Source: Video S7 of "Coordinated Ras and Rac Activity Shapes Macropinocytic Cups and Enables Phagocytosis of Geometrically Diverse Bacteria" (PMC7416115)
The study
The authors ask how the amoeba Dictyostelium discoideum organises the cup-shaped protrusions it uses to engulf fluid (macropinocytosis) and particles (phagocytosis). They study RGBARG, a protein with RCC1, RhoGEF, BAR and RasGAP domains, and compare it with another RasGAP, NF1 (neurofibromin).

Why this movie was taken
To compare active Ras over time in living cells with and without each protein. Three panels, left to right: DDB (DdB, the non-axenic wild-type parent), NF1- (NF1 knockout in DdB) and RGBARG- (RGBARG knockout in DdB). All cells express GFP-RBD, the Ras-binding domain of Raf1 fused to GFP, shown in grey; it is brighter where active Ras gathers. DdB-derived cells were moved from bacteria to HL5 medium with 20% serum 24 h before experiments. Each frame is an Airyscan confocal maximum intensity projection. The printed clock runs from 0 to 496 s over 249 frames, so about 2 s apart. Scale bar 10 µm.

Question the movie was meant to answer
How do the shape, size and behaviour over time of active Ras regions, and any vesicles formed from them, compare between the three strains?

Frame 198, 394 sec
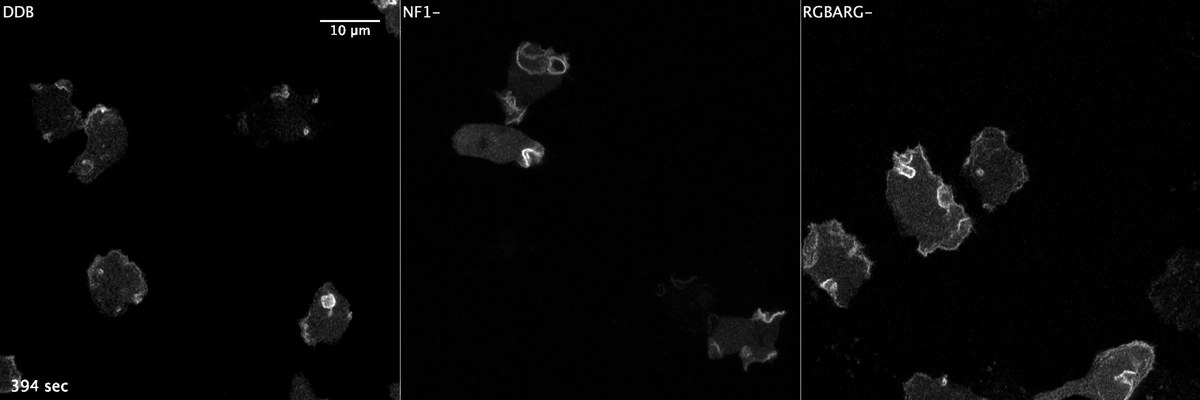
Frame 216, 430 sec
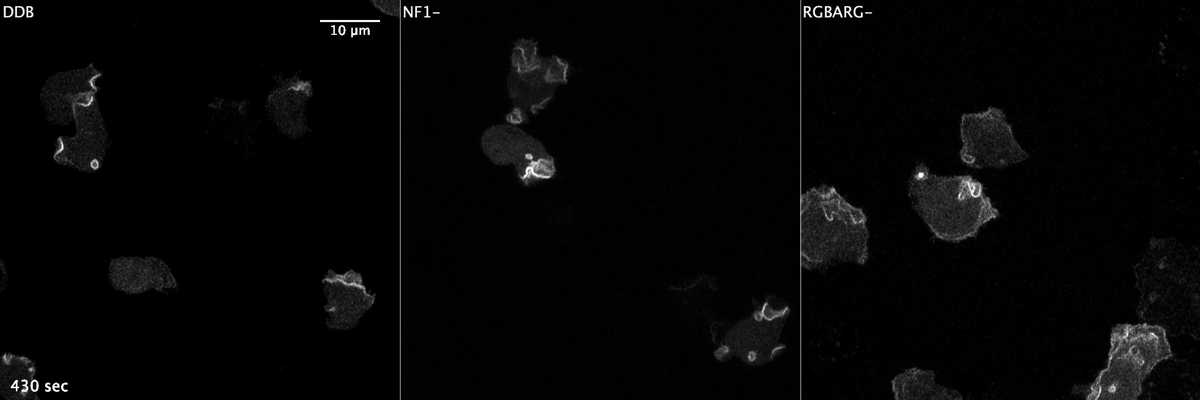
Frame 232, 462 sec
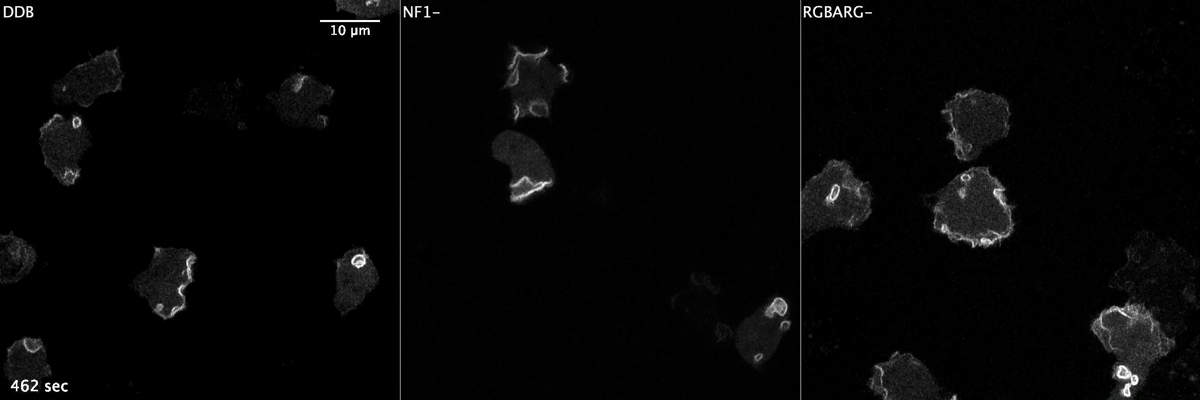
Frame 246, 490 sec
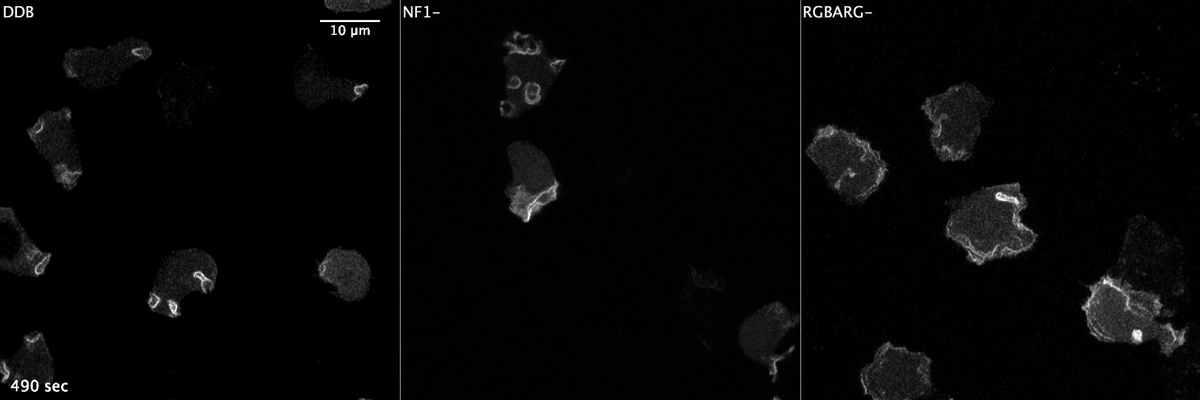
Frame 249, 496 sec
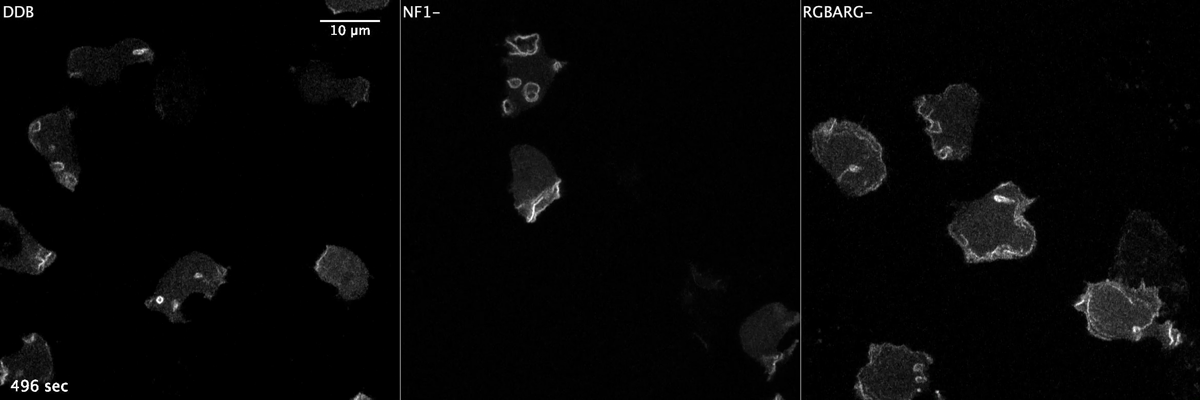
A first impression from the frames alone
In single-front cells a new strong front appears only after the internal ring has lost active Ras; RGBARG- cells keep both at once. Seen: the DdB cell closes a ring by ~384 s, which is gone by 412 s, and its strong new band appears only at ~424-430 s. The next ring (462 s) is gone by ~486 s and the cell is still nearly blank at 496 s. The middle NF1- cell loses its rings by ~278 s and relights its margin from ~286-298 s. RGBARG- cells carry bright rings while long ruffles stay active (160-194 s, 452-490 s). Inference: the internal ring may hold a limited component (Ras, a RasGEF, PI3K) or send out inhibition, making closures rhythmic, and RGBARG may be part of that coupling. Few cycles were seen. A weak flank patch at 384-394 s in the DdB cell, and NF1- cells with rings plus fronts, show that the rule is not absolute.

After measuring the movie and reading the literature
Fresh drinking vesicles do not always block fronts
Three amoebae seemed to wait until newly swallowed vesicles lost active Ras before making a strong new front, but three others, two of them with RGBARG intact in this movie and one control in a sister movie, built or strengthened fronts while such vesicles were still lit, so waiting is not a general rule and not something only RGBARG loss breaks.

When Dictyostelium drinks, a patch of active Ras becomes a cup, closes, and remains for a while as a bright ring around the internal vesicle. The first reader proposed that a strong new front waits until this ring fades, and that RGBARG may enforce the wait. The decisive tests, a second label for total Ras or a RasGEF and many cycles in reporter-matched cells, cannot be run on this movie.

The named sequences are real. The DdB lower-right cell loses its ring by f206-208 and makes a strong band at f214-216. The middle NF1- cell loses its rings by f140 and relights from f143. A third cell, DdB left-centre, also goes quiet after its ring fades.

They do not make a rule. In the first cell a flank patch starts at f194-196 beside a lit ring, and the last frames show a left-margin band. Its pause coincides with loss of more than half of its projected signal, which later returns, so part of the gap may be the cell leaving the imaged height. A neighbouring DdB cell strengthens an existing band from 3.3 to 9.3 times cytosol beside its own bright ring. The NF1- upper cell starts a front from nothing at f54-58 beside a lit ring. An Ax2 control does likewise in Video S6. So three hand-picked cells fit and three do not. New domains began during ring-lit time about as often as chance predicts, 5 of 18 in DdB against 5.2, but numbers are small and the ring detector made errors. Against my reading, surface signal was lower while rings were lit in 16 of 20 tracks. Transfer of signal from cup to ring predicts this, as would inhibition; all six RGBARG- tracks show it, so it gives RGBARG no special role.

The simplest account is inferred: a lip closure takes in nearly all of one domain, leaving a single-domain cell empty, while cells with several domains, or cups closing at the base, keep a front. Light-sheet work describes both routes; closure type was not scored here.

The source paper already reports that surface signal ends at closure in Ax2 and NF1- cells but not in RGBARG- cells. What it leaves is the delay to the next front. A weak quiet period after closure remains possible, consistent with excitable Ras, but this movie cannot show it. A strict block by the ring is contradicted; inhibition and a role for RGBARG in it are unsupported.

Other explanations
1. Limited component or inhibition sent by the lit ring (first reader). For: the order in 3 cells; lower surface signal with rings in 16 of 20 tracks. Against: 3 counterexample cells, the flank patch during ring 1, census at chance. An obligatory rule is excluded by these cells; a weak bias is not. About 12%.
2. Cell-wide excitable refractory or rounding pause, not tied to the ring. For: blank phases in DdB left-centre and NF1- middle; excitable Ras is established (PMC6432713). Against: cells that never go blank. About 15% as main cause; compatible with the best explanation.
3. Z-range or shape artefact. For: the named DdB cell loses over half its projected signal during the pause. Against: the NF1- middle cell keeps its area (about 2120-2150 px) and cytosol 41-46, so its pause is real. Likely contributes to the DdB delay; about 5% as the whole answer.
4. Reporter depletion. For: r = -0.63 in the NF1- cell. Against: r = -0.07 in the DdB cell. Minor.
5. RGBARG needed for ring-front coupling. Against: fronts and rings coexist in DdB, NF1- and Ax2 cells too; RGBARG- domains are long and persistent, so overlap is expected. About 3%. No rescue or reporter-matched test could be run.

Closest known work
PMC7416115 (source, opened): nearest; same contrast of surface extinction at closure between strains. Left as new: only the delay from ring loss to the next front, seen in 3 cells and contradicted in 3.
PMC7614961 (opened): Ax2 lip closure extinguishes the domain, base closure leaves one that makes more macropinosomes; 2.71 domains per cell. PIP3, mainly Ax2.
PMC7616836 (opened): review, same two closure routes.
PMC6432713 (opened): excitable Ras waves, refractory period as a property of excitable systems; no macropinosome rings.
PMC6304742 (opened): cites 'drink or drive', cups and pseudopods competing for fixed cytoskeletal resources; not from internal rings.
PMC10806400 (opened): IqgC stays on macropinosomes with active Ras after closure; no effect on fronts in passages read.
PMC5154761 (opened, passages): kymograph of successive cups; no post-closure pause in passages read.

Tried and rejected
Ring-versus-surface correlation per track: down to -0.62 in DdB, -0.85 in RGBARG-. Not taken as evidence of inhibition because a closing cup moves signal from the surface class to the ring class and because it does not separate genotypes; it still runs against my reading and is reported. Automatic ring class: misread an open arc and a cell overlap, so hand-placed boxes were used for key cases; boxes may take in neighbouring membrane. Not run: lagged cross-correlation over many cells, reporter-matched comparison, closure-type scoring, second label for total Ras or a RasGEF. Frame repeats and splices: none found.

